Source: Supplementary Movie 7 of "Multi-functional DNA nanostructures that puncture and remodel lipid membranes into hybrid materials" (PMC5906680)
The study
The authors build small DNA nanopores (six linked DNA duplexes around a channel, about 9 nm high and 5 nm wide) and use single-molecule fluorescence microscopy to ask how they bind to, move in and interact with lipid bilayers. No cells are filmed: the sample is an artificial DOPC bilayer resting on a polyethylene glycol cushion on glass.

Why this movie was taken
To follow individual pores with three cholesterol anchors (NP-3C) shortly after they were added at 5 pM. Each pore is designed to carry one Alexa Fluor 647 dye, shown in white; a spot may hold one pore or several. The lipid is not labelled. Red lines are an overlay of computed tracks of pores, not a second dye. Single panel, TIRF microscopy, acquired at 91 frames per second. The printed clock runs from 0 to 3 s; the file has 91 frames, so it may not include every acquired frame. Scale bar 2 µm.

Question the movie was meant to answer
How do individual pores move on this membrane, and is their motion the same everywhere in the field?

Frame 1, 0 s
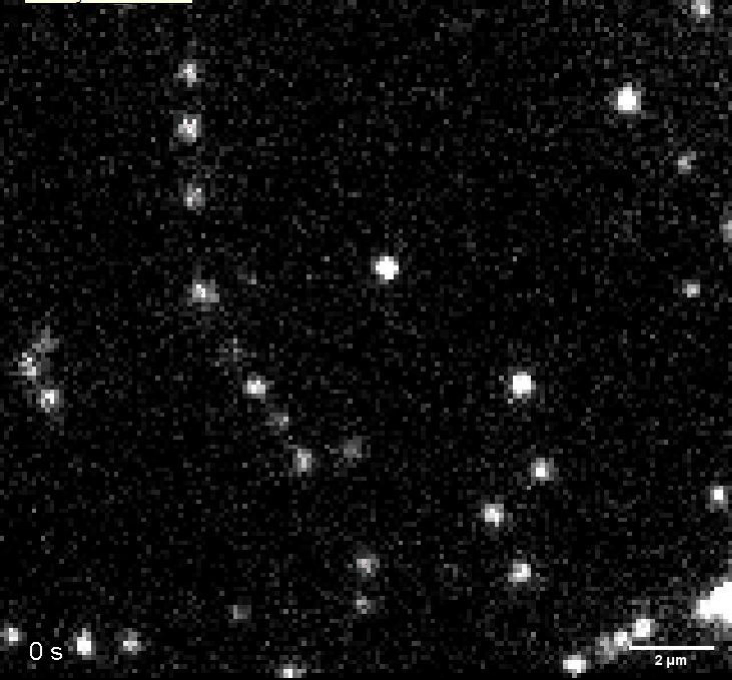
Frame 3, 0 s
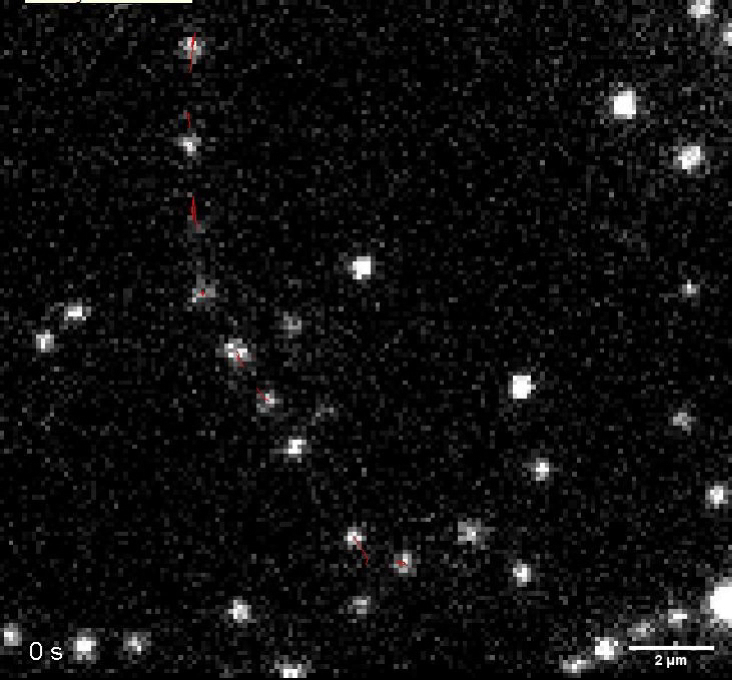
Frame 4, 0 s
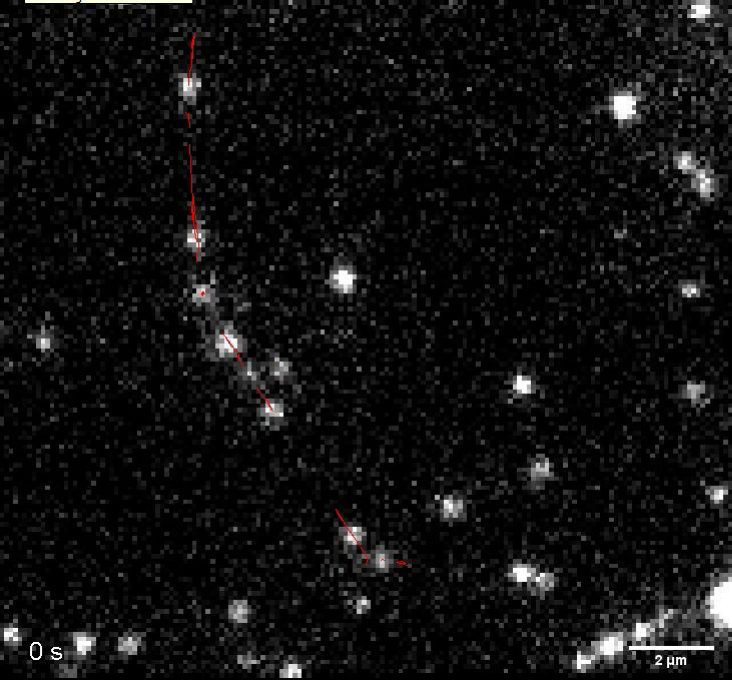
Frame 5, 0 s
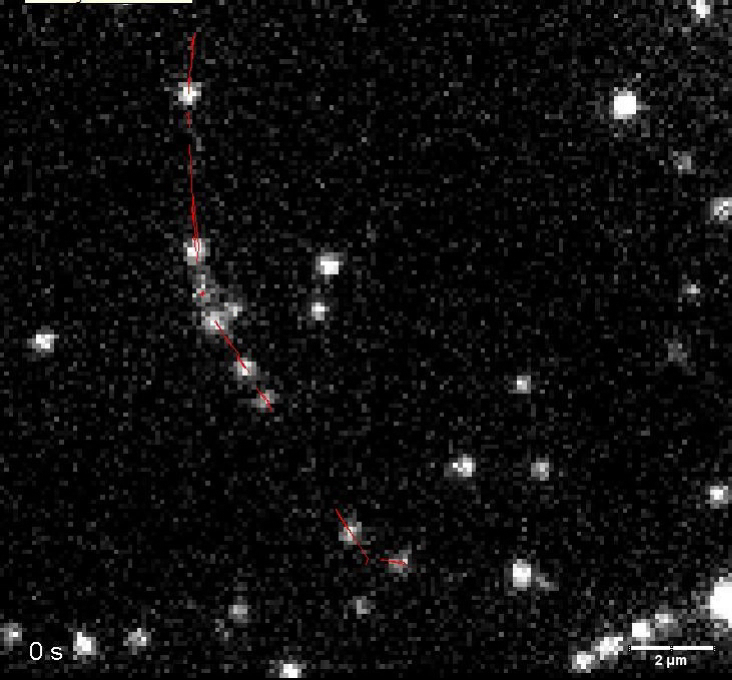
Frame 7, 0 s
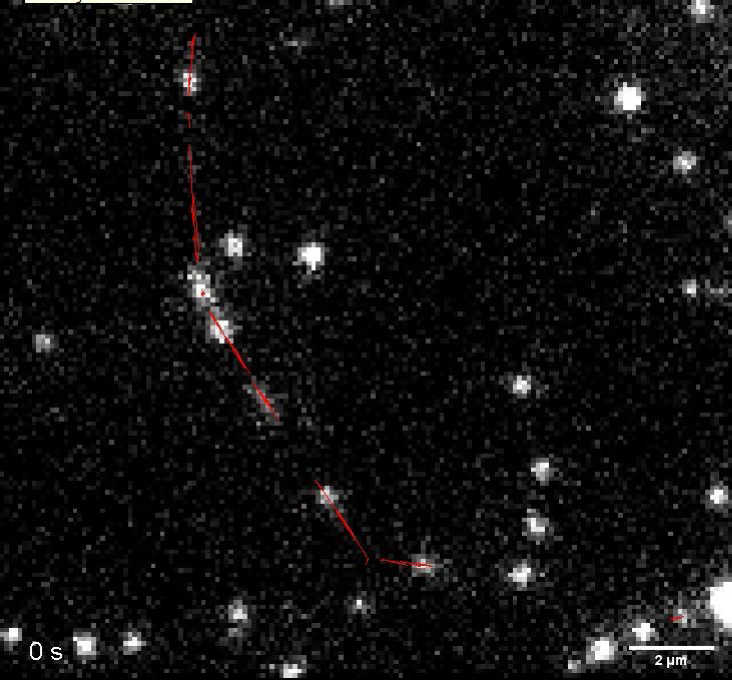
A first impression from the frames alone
Mobile pores are strongly concentrated in the lane, far beyond what equal membrane density allows. Frames: the lane usually shows about 6-8 spots, all but one mobile, along roughly 10-15 µm, while only about 2-5 mobile pores are visible in the remaining roughly 270 µm² (area estimated from the scale bar). Inference: at equal density per membrane area, the lane would need an effective width of tens of µm, yet it is narrower than an optical spot. Even a tube 1 µm in circumference would be enriched more than tenfold. Possible causes are easier cholesterol insertion into highly curved lipid, a larger surface exposed to solution during binding, or trapping after entry. The notes treat confinement but not this imbalance, which may say how membrane shape selects pores.

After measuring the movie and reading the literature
DNA pores crowd into thin lipid tubes
In this movie a lipid tube thinner than the microscope can resolve holds, per micrometre of length, as many DNA pores as about 5 square micrometres of flat membrane (16 if only moving pores are compared); the paper already says pores are enriched in such tubes but gives no number for it.

The decisive test, pore and lipid label on one tube, cannot be run on this movie, and no control pore on tubes is available. What follows is a count, with its cause untested.

The count holds. One 16.1 µm lane carries about 6.3 pore spots per frame; 226 µm² of surrounding membrane carries about 5.3 mobile and 10.9 immobile spots. At equal density the lane would have to be 5.5 µm wide to match all open spots, or 16.4 µm to match the mobile ones. The same curve moved sideways catches 0.02-0.59 non-immobile detections per frame instead of 3.25.

The larger figure should not be leaned on. Open pores turn immobile with time, from about 80% mobile to under 10% in an hour in Fig. 3, and two thirds of open spots here are already immobile. Very fast pores are also missed, which could inflate the mobile ratio 1.6-2.9 times, and mobile pores are uneven across the field.

An excess of the same sign appears on the four tubes counted in Movies 5, 10 and 11. All were filmed because they held tubes or protrusions.

Hidden membrane could be tested only on another tube. In Movie 8 the lipid signal equals about 0.5-0.7 µm of flat membrane width, far below 5.5 µm. If the lane is similar, pores are roughly 8-11 times enriched against all spots and 25-30 times against mobile ones. Supp Fig. 7 shows tubes of very different brightness, so this is an order of magnitude.

The cause is open. No reliable passage between lane and open membrane was seen, and the paper reports bouncing, which fits pores enclosed when the tube formed. But pores in protrusions exchange over tens of seconds (Supp Fig. 6), and this clip is far shorter, so trapping is not shown. A preference for curved or luminal membrane is equally possible.

The reader thought the imbalance was untreated. It is treated: the Discussion names 'substantial enrichment in lipid nanotubes' and suggests thermodynamic or kinetic preference, Fig. 1 draws it, and Fig. 5 with the text gives twofold enrichment in protrusions. Proteins sort into nanotubes about 20-fold and up to 100-fold. Only the single-molecule count for tubes is added.

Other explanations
1. Hidden membrane area (fold, stack, bundle): needs 5.5-16 µm of membrane per µm of lane; Movie 8 gives about 0.5-0.7 µm on one other tube. Not testable on this lane; tubes vary. Full explanation 0.06.
2. Detection bias: worst case 1.6-2.9-fold on the mobile ratio. Full explanation 0.02.
3. Open pores turning immobile: supported, by the 2:1 immobile majority and Fig. 3a,b. It accounts for about threefold of the mobile ratio; 5.5 µm remains. Full explanation 0.03.
4. Pores enclosed or carried in with excess lipid when the tube formed: fits the excess-lipid requirement and no seen exchange; untested. About 0.4 as main cause.
5. Field selection: certain; the ratio cannot be generalised beyond the tubes counted.

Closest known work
Nearest: PMC5906680 (source; opened): the same finding in words for tubes and twofold in protrusions at 5 nM; what is left is only a single-molecule tube-versus-flat count at 5 pM. PMC4634128 (opened): I-BAR domain up to about 20-fold enriched inside nanotubes at low density, weaker at high density, normalised to lipid; same kind of result, different molecule, tube radius controlled. PMC9750143 (opened): ATG12-ATG5-ATG16L1 up to 100-fold on nanotubes, 63 ± 35 at 20-40 nm radius. PMC5824810 (search result only): curved DNA origami shaping membranes. Searches in checks returned no other count of DNA pores in tubes against flat bilayer.

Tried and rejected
A pore-poor strip beside the tube: main movie 0.008-0.012/µm² within about 0.5-2 µm vs 0.023-0.033 farther out; Movie 10 green about 0.02-0.08 within 1 µm vs about 0.3 beyond; Movie 11 no consistent strip. Mobile pores are patchy and spots near a bright tube are hard to localise, so not claimed. Enrichment through brighter multi-pore spots: rejected. Entry and exit rates: no reliable event, no rate. 5-sigma detection was dropped for open membrane (12 mobile detections/frame, median amplitude 26, mostly faint noise); taken at face value it would halve the mobile ratio or more. Absolute diffusion not used: the file's frame interval is ambiguous.

